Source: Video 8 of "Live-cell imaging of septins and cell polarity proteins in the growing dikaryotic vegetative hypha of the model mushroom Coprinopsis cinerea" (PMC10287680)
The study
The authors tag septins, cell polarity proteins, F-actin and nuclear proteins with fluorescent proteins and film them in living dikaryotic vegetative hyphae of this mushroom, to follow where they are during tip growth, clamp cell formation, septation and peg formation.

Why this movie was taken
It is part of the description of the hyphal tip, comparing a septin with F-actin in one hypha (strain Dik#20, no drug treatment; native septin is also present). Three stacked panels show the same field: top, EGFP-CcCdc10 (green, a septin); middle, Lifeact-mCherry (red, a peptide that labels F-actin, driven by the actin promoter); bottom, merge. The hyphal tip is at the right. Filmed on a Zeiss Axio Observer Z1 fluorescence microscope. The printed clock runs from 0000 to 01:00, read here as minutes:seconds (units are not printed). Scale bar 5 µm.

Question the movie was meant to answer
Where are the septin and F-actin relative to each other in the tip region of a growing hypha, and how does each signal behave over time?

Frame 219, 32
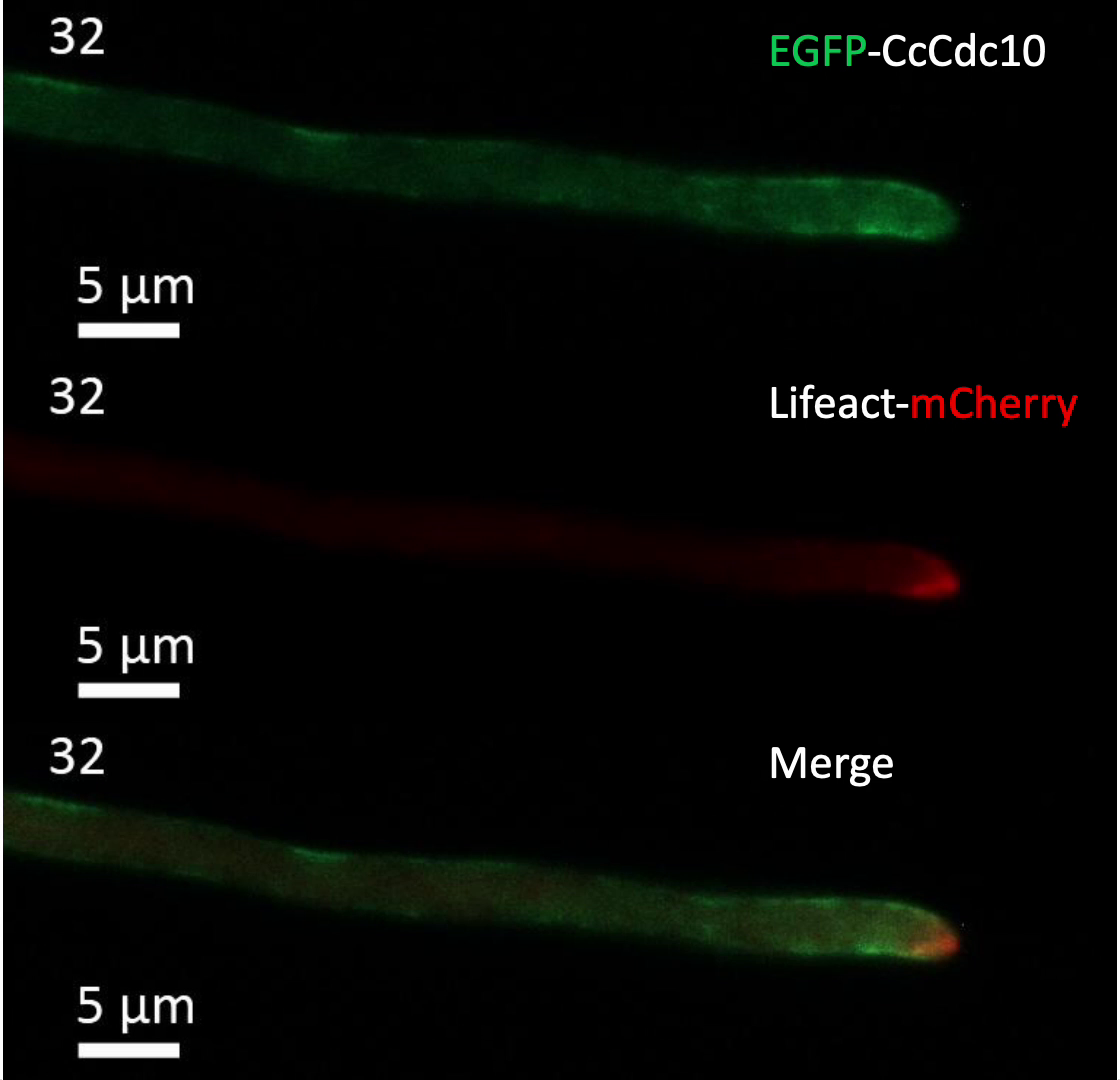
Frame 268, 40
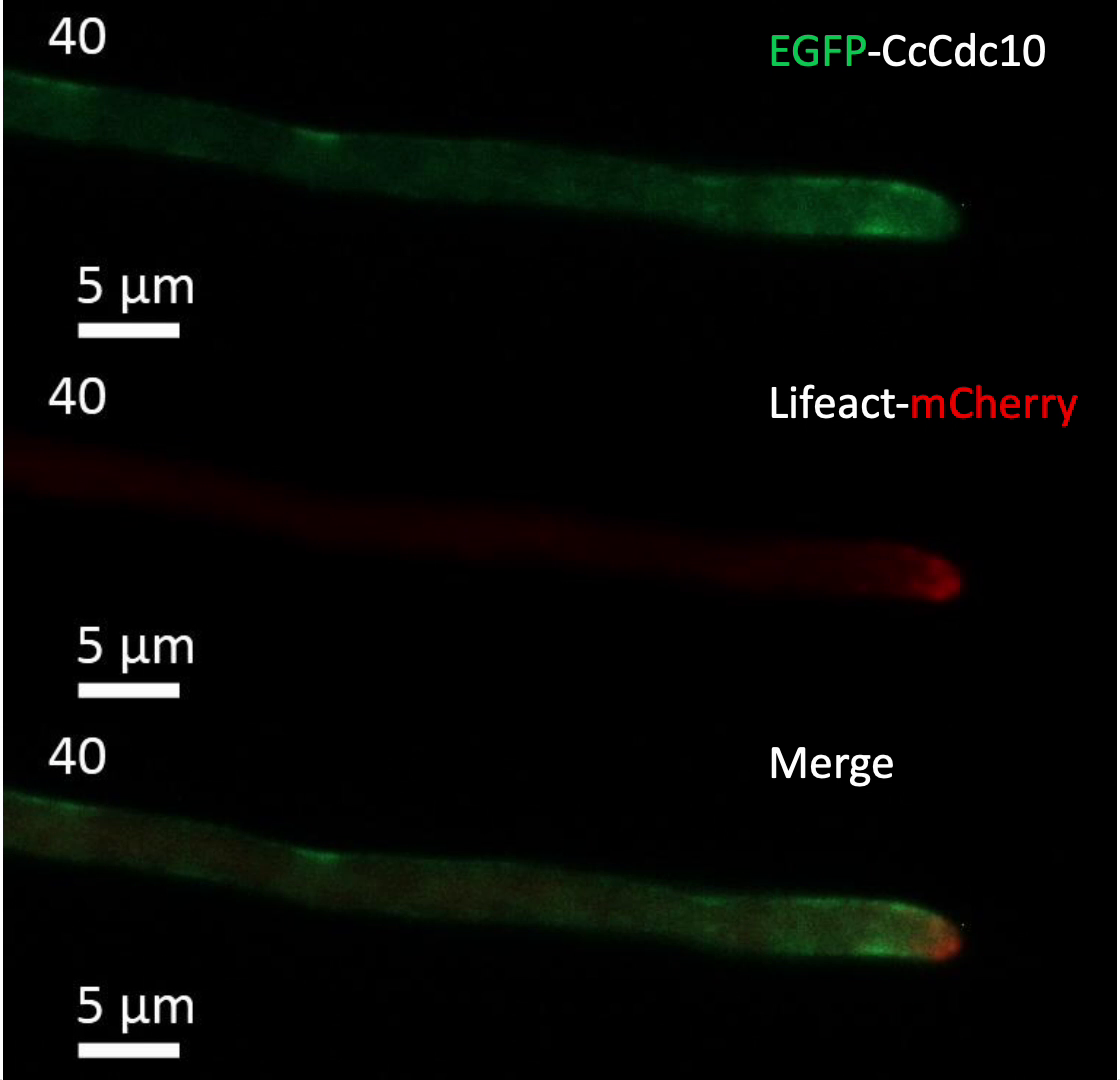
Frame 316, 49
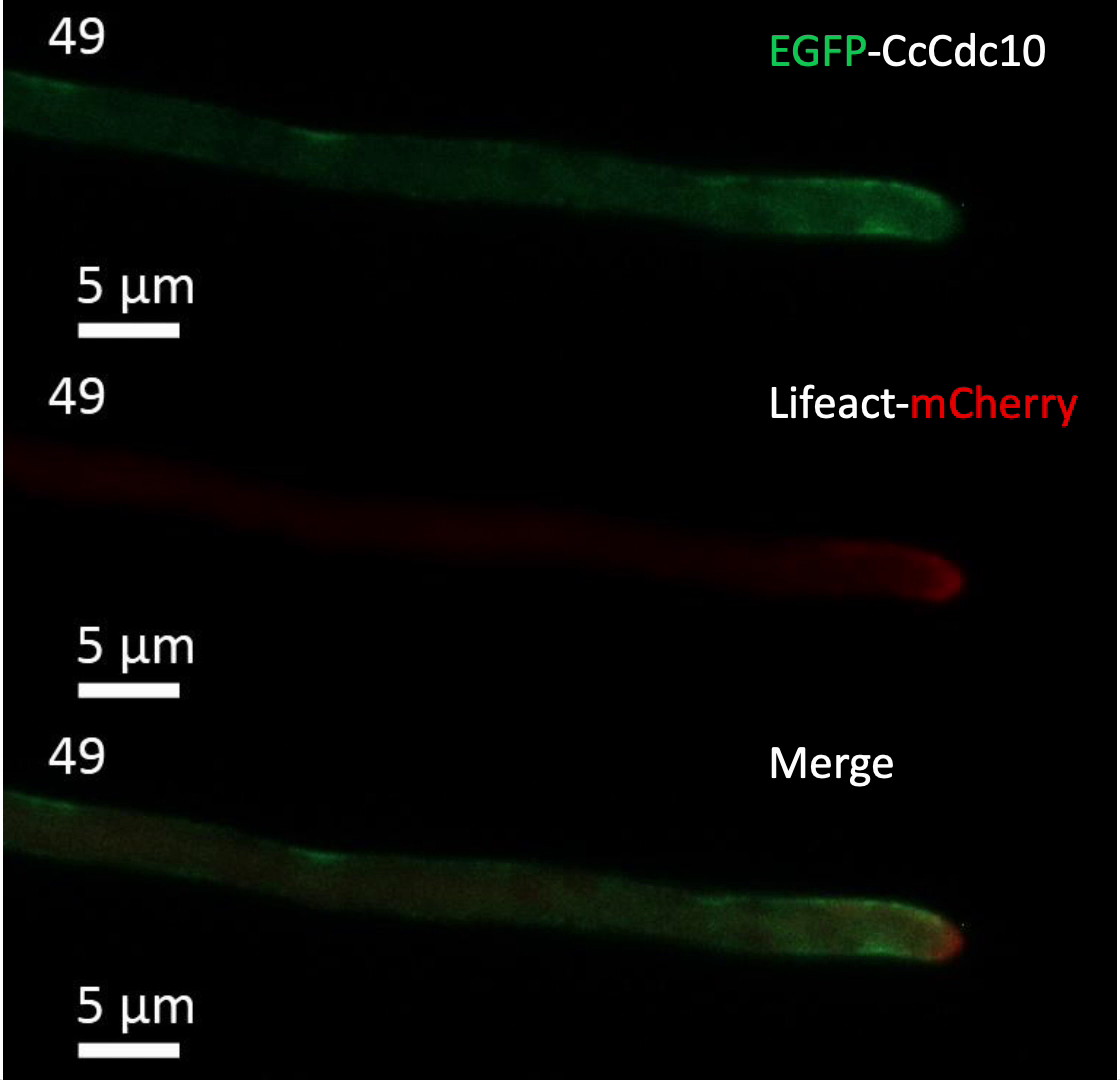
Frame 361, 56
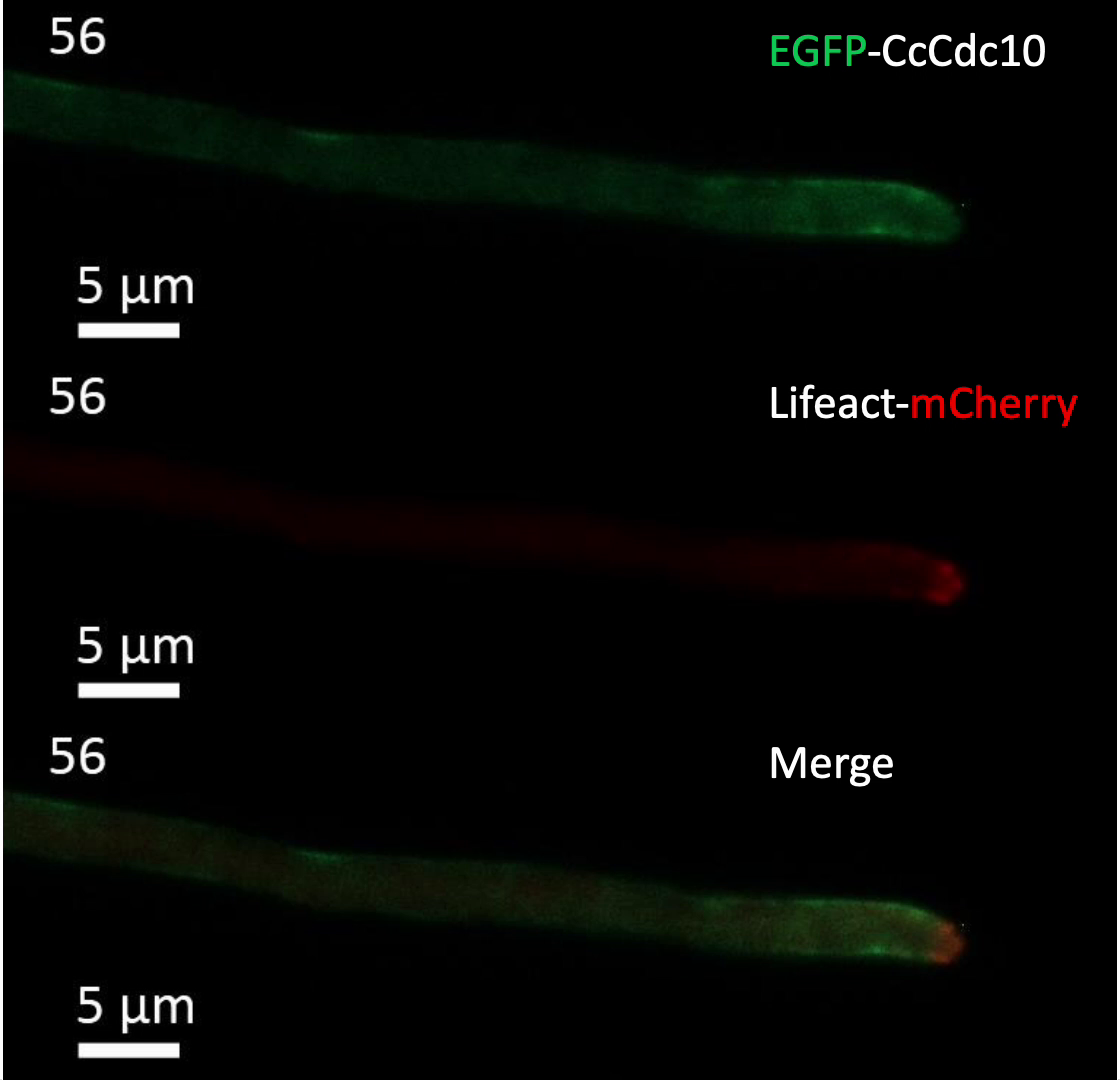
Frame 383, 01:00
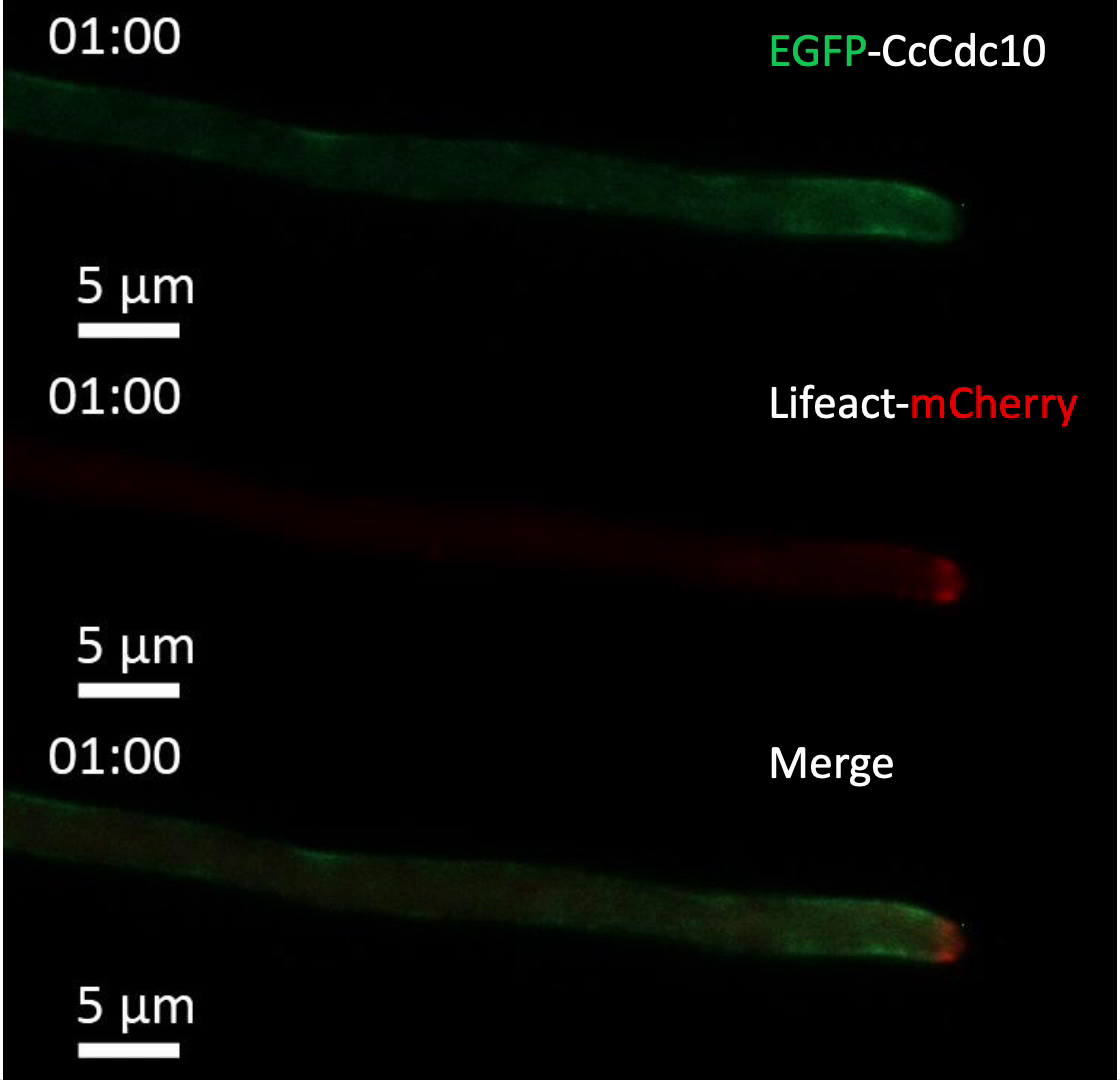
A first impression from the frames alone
A broad subapical F-actin bloom appears behind the cap and vanishes within about 10 s. Seen: between about 43 and 49 a weak, broad Lifeact signal rises along one shoulder well behind the apical cap, while the shaft keeps dimming. By 56 it has faded and the tip signal has regrouped into spots. At its peak it runs beside the shoulder septin, the clearest overlap of the two markers in the movie. It reaches much farther back than the spread at 08, so it may be a separate actin structure rather than an enlarged cap. Known: transient, mobile subapical actin webs have been described in Aspergillus hyphae. Inference: this mushroom tip may have a similar short-lived network, unexplained by the two-zone picture. Tilt, focus or a local change in cytoplasmic volume could mimic it.

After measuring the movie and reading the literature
Brief actin patch behind a mushroom hyphal tip
In one mushroom filament filmed for one minute, actin brightened once on one side a few micrometres behind the tip, spread backwards and faded within about ten seconds, while a second, fainter actin signal travelled away from the tip on the other side, much like actin movements already described in another fungus.

The tests that would decide the cause could not be run. There is no cytosolic marker, z-stack, endocytic marker or second hypha filmed every second; the only other Lifeact movie was taken every five minutes. Everything below is one hypha in one minute.

Just behind the tip the actin reporter really does brighten on one side. On the upper shoulder, 3.5-6.5 µm behind the apex, Lifeact rises by about half between seconds 39 and 45 and is back by second 50. Meanwhile the middle and the opposite flank dim, and the merge panel shows the same rise. It is the largest of four transients of at least 25% on the flanks; green has none. Afterwards the cap regroups into spots. The first reader's observation stands.

Focus is unlikely as the sole cause: the septin edge neither sharpens nor jumps, and neighbouring stretches stay put. Against my reading, septin at the same place brightens by about a fifth, and the two colours fluctuate together weakly everywhere. A small optical or volume contribution therefore remains, and I make no claim that septin and actin are coupled.

Is it a separate actin structure? The kymograph the reader asked for argues against a burst arising apart from the cap. The excess peaks first beside the cap at second 41, at 5 µm by 45, and at 6.5 µm by 48. No mesh is resolved. A cluster of cortical actin patches, or a cable joining them, explains it more simply: in Aspergillus such patches last about 13.5 s, and in Neurospora the patch collar extends well beyond this distance.

The opposite flank shows one faint Lifeact excess moving away from the tip, from about 6 to 16 µm, over seconds 27-51 at about 0.41 µm/s. It survives an unguided fit (r = 0.99) and a null test (p = 0.005), and green shows no such travel (p = 0.13), although it has a small bump beside the track. It resembles the Aspergillus 'actin worms', which move from the tip at about 0.4 µm/s. That the two are the same structure is inference. The figure and movie bars disagree by about 1.7-fold, so the speed match could be partly luck.

The source paper already reports fluctuating subapical Lifeact patches inside the septin from this movie and draws them, without duration, reach or rearward travel. What remains new is small: the timing of one burst and one rearward actin track in a mushroom hypha. Fast z-stacks of Lifeact with fimbrin, tropomyosin and a free fluorescent protein in many hyphae would settle it.

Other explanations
(1) A separate subapical actin web (first reader's idea). For: broad, transient, mobile. Against: it starts next to the cap and passes back, and no mesh is resolved; the web paper could not be opened. 15%, overlapping with the best explanation. (2) Focus or tilt. For: septin at the same place rises about 18-23% at the same time (66 to 81, then 62-66). Against: green edge width stays at 5.6-6.2 px with only slow drift, adjacent green does not rise, and red rises at least twice as much. 8% as sole cause. (3) Local cytoplasm volume or a passing organelle. For: red and green correlate weakly on all flanks (r 0.20-0.36), and green has a small +10% bump beside the lower track at 191 px, second 36. Against: middle red and green fall during the bloom; green shows no significant travel. 7%; not excluded for the faint track. (4) Crosstalk, or true septin brightening with actin: may explain the green rise, cannot be separated, and does not explain the red. (5) Compression or display artefact: present in two panels over about 10 images. 2%.

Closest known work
Nearest: PMC12422587 (opened), A. nidulans with Lifeact: cortical patches lasting about 13.5 s, patch-linked cables, and basipetal 'actin worms' at about 0.4 µm/s. Same: reporter, duration, speed (by the movie bar), direction. Different: ascomycete, resolved structures, many events, no septin channel in the passages read. PMC10287680 (source, opened): fluctuating subapical Lifeact patches, same movie, no timing or travel. PMC3365027 (opened): N. crassa patch collar 8-9 µm wide behind a clear zone of about 4 µm. PMC7098657 (opened): Magnaporthe subapical patches, cables and patches moving along bundles. PMC4860496 (opened): A. nidulans cables, sometimes split with the backward part transported. Schultzhaus 2016: seen only as a citation in a check, not opened. Left as new: timing of one such event and one rearward track in a mushroom hypha.

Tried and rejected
Bleaching: signal elsewhere falls while the bloom rises. Whole-field focus change: edge widths steady. Codec: merge panel agrees, though it comes from the same acquisition and is not biological replication. First track fit used a corridor that favoured a line; replaced by an unguided fit and a null test. In the merge the unguided fit is poorer (r 0.63), because three positions (260-280 px) pick an earlier peak, although the merge line search is significant. No rearward track on the upper flank or middle in the 18 s line search; the bloom is too short for that test, so its rearward spread rests on peak times only. Septin-actin coupling: not kept, since red-green correlation of similar size occurs in the middle and on all flanks and remains without the bloom (r 0.325). First kymographs partly blank and first bar measurements wrong, both redone. Searches for the actin web paper found no open copy.

